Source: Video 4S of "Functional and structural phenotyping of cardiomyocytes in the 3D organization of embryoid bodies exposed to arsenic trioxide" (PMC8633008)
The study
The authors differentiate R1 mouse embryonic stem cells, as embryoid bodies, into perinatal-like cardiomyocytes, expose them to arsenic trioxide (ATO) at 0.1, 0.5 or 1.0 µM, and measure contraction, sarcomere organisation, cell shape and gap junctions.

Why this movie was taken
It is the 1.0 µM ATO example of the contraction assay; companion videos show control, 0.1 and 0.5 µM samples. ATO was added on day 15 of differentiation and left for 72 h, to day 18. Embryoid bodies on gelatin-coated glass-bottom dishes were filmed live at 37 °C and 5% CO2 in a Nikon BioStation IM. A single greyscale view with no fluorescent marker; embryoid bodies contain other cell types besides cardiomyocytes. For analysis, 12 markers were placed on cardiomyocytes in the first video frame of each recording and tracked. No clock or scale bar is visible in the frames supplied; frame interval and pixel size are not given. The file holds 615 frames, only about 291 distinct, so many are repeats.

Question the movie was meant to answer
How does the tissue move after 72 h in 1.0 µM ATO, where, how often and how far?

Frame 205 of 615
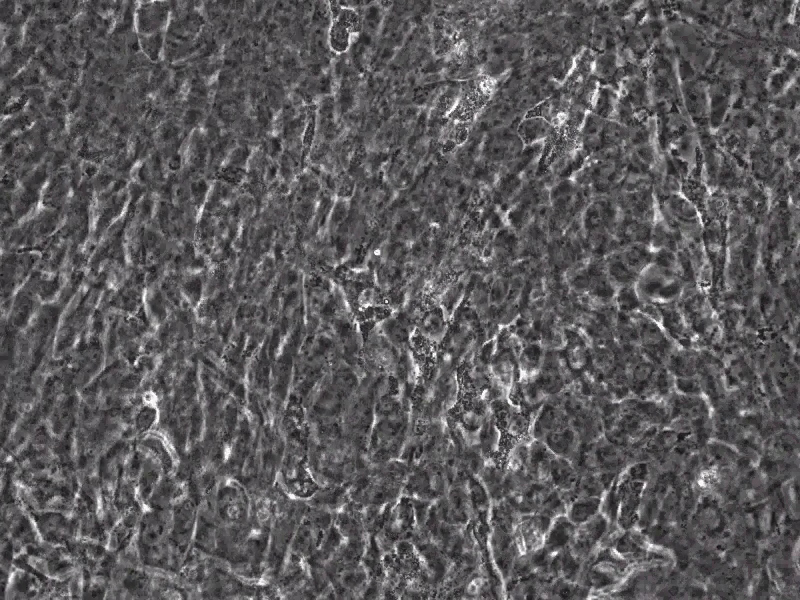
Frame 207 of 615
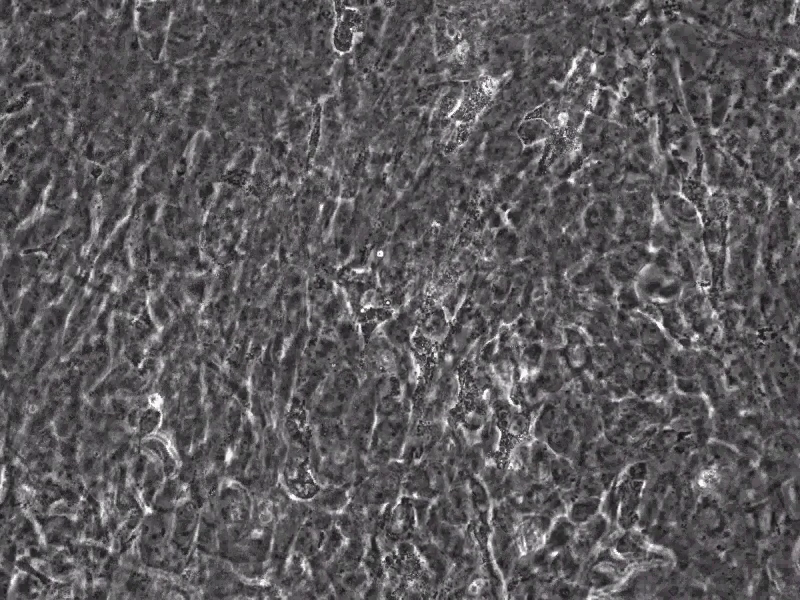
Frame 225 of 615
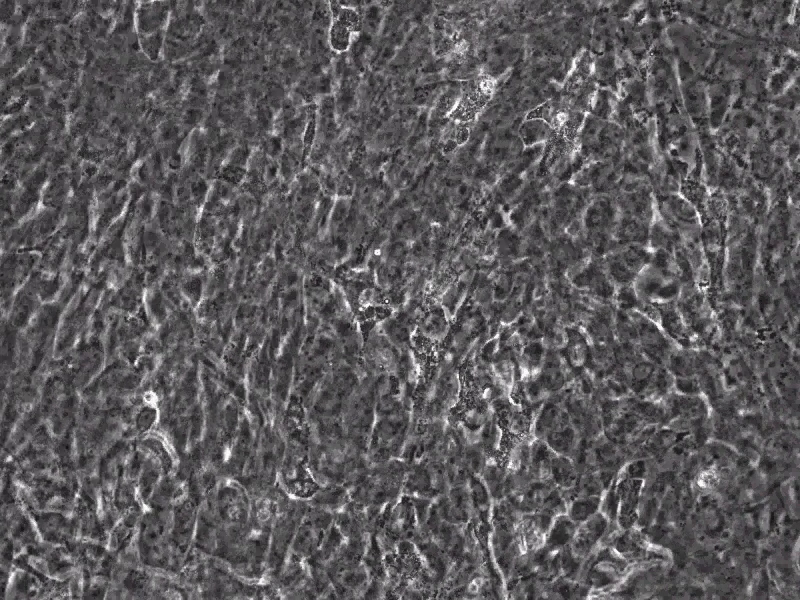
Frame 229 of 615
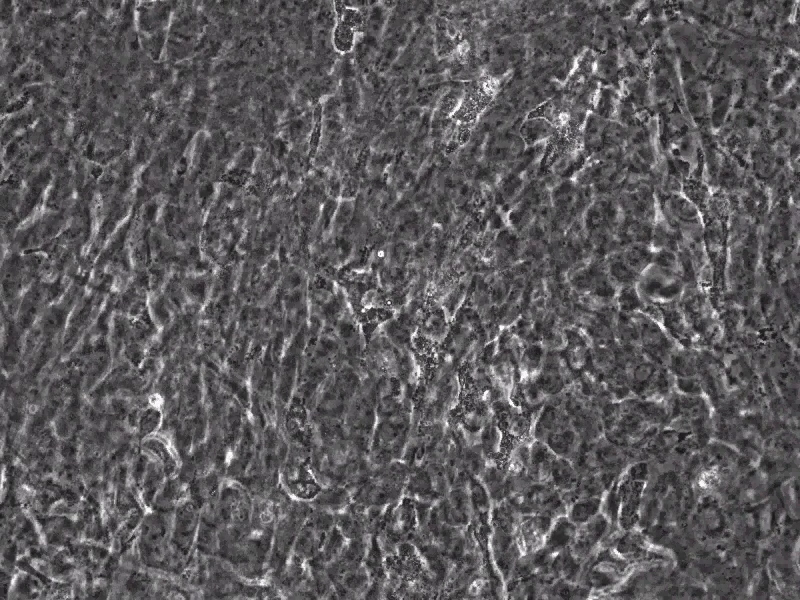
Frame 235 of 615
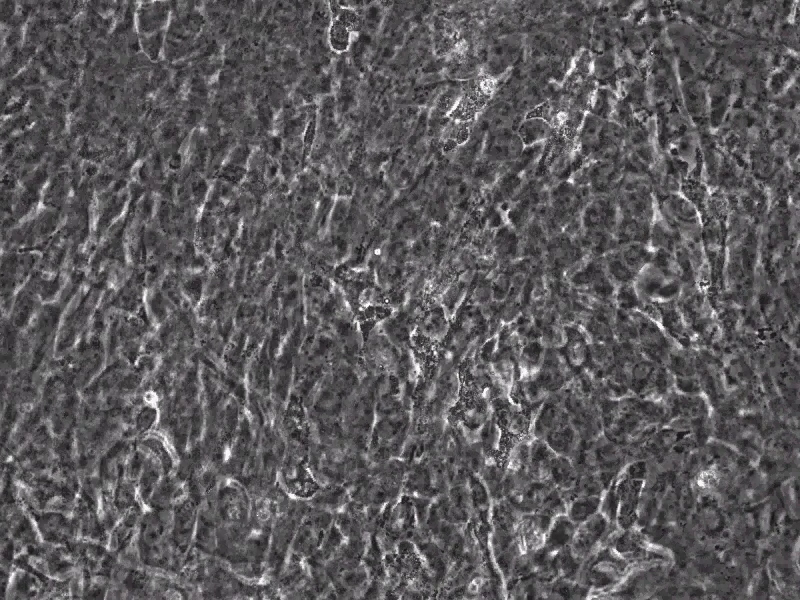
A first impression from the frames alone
The apparent two rhythms may be one travelling wave seen stroboscopically; sorting images by beat phase could decide. Frames: for similar displacement of the body, the upper middle moves about half as far at 593 but much farther at 615, and slightly farther than the body at 239, 243 and 261. A single fixed map cannot give these ratios. The elongated cells' strongest rhythm is one beat per about 2.2 distinct images, so successive images catch shifting phases of the beat. Inference: one wave with a constant delay would produce two motion patterns a fraction of a cycle apart, whereas independent pacemakers would let the delay wander. The shifting sampling could allow an average beat to be rebuilt.

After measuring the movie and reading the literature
Two neighbouring heart-cell patches beat independently
In the one movie at the highest arsenic dose, two adjoining patches of beating heart cells keep slightly different rhythms and slip past each other by about three to five beats in some 130, so the motion is not one wave crossing the sheet.

What cannot be tested comes first: no electrical signal was recorded and there is one movie per dose, so the mechanism and any role of arsenic remain open.

The first reader noticed that two parts of the sheet do not keep a fixed ratio of movement, and suggested one wave seen stroboscopically. The observation is partly right. At 593 the upper middle moves about half as far as the refractile body (2.0 against 3.6 pixels); at 615 as far or farther (3.7-5.2 against 3.6). Frames 243 and 261 are essentially rest images and 239 depends on the point chosen. Sampling is about 2.25-2.4 images per beat.

The movement resolves into two territories: B, the left edge with the refractile body, and A, the upper middle and right. I ran the reader's own test. Ordering images by A's phase rebuilds A's beat (83% of variance) but leaves B a filled cloud (3.6%, null 4.1%), and the reverse ordering does likewise. A passes through 130.3 cycles while B passes through 124.9. Single regions without unmixing give a smaller slip, 3.2 cycles, with a poorer left-side fit, so the count is about three to five. Both patches share every image, so timing errors and repeats cannot create slip. All six simulated locks were recovered with nearly no slip. So were real ones: two regions inside A slip 0.03 cycle, and control and 0.1 µM regions 0.04 and 0.03. Far-right and lower-left tissue are unrelated (p=1.00).

Some results pull the other way. Upper middle and lower left are related when not unmixed, consistent with mechanical tugging, and phase differences gather near a quarter cycle, though locking is no higher than chance.

A single source with periodically dropped beats was simulated: moderate delays fail, and only a delay sweeping nearly the whole cycle fits. Two separate pacemakers, tethered near their border, is therefore the best explanation. Aliasing leaves open which is faster.

In the other movies, 1 of 3 (0.5 µM) has a left area that appears to contract on its own, less securely; 2 of 3 (control, 0.1 µM) keep one rhythm.

The paper pools twelve markers into one rate per dose, and I found no regional rhythm in its text, Figure 1 or legends. The group's 2015 study described 'one or few small beating foci' at 1.0 µM under longer exposure, and independent rhythms of unconnected cardiomyocytes are established. This is a new case of a known kind. Its practical point, an inference only, is that pooled markers can mix two rhythms and passive tugging.

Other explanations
1. One travelling wave with constant delay: about 2%. Both of its own refutation tests are met: no relation after sorting, drifting delay. The near-empty interior of the A-B plot looks like a loop but is what brief on/off beats give: 4 points vs 6.9 expected if independent, range 3-11.

2. One source with growing delay and a dropped beat about once in 24: about 7%. Simulated: delays spanning 0.1-0.5 or 0.1-0.7 of a cycle leave A predicting 17-37% of B, locking 0.43-0.70 and phase bins down to 0-5; the data show 3.6%, 0.17 and a least-filled bin of 18. Only a delay sweeping almost the whole cycle (0.05-0.95) reproduces the data (2 of 2 runs), which is physiologically strained (inference) but not excluded.

3. Separate pacemakers with weak coupling and intermittent locking: about 15%, a variant of the main explanation. Steps in the slip and the excess near 0.25 suggest it, but locking 0.17 is exceeded by 33% of shifted nulls.

4. Stroboscopic, duplicate-frame or drift artefact: under 3%. Timing is common; the same method finds no slip inside A or in two other movies.

5. Passive tether of the upper middle by the left edge: real but secondary (1.1-2.1 px per B beat); far-right tissue shows almost none.

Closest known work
Nearest opened: PMC4597215 (matching passages). Same group, ATO throughout 15 days; at 1.0 µM 'one or few small beating foci' instead of whole-mass contraction. Same: separate foci at the top dose. Differs: exposure schedule; no separate rhythms or phase measured in passages read. What is left as new: the measured phase slip between two adjoining patches in one 1.0 µM movie.

PMC3123623 (opened at matching passages): unconnected cardiomyocytes beat with independent rhythms, synchronise through a fibroblast and can lose synchrony for under 30 beats. Same: neighbouring independent rhythms. Differs: single-cell chip networks, no arsenic.

PMC8178324 (opened; only a methods/reference passage matched): synchrony of cardiomyocyte clusters; abstract used.

PMC9965385 (opened, no match for asynchrony words): sodium arsenite in mouse embryoid bodies.

PMC13405318 (not opened): synchrony measurement among beating clusters.

The searches found no paper measuring this slip in ATO-treated embryoid bodies; they were not exhaustive.

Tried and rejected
- Reading the A-B plot as a clean loop: a shuffle test shows the empty interior is expected from brief on/off beats.
- Quadrant counts alone: a quarter-cycle lock could mimic them, so slip and phase sorting were needed.
- Direction of travel from image order: A to B 21, B to A 20; undersampled, not used as proof.
- Raw left versus upper middle: tugging gives apparent prediction (R2 0.57; 0.47), so distant regions were used.
- Event-phase histograms of a check: undersampling piles events at phase 0; not used for the main movie.
- An exact slip count: 5.4 for unmixed territories, 3.2 for single regions; only about 3-5 is claimed.
- Absolute rate in Hz: frame rate unknown.

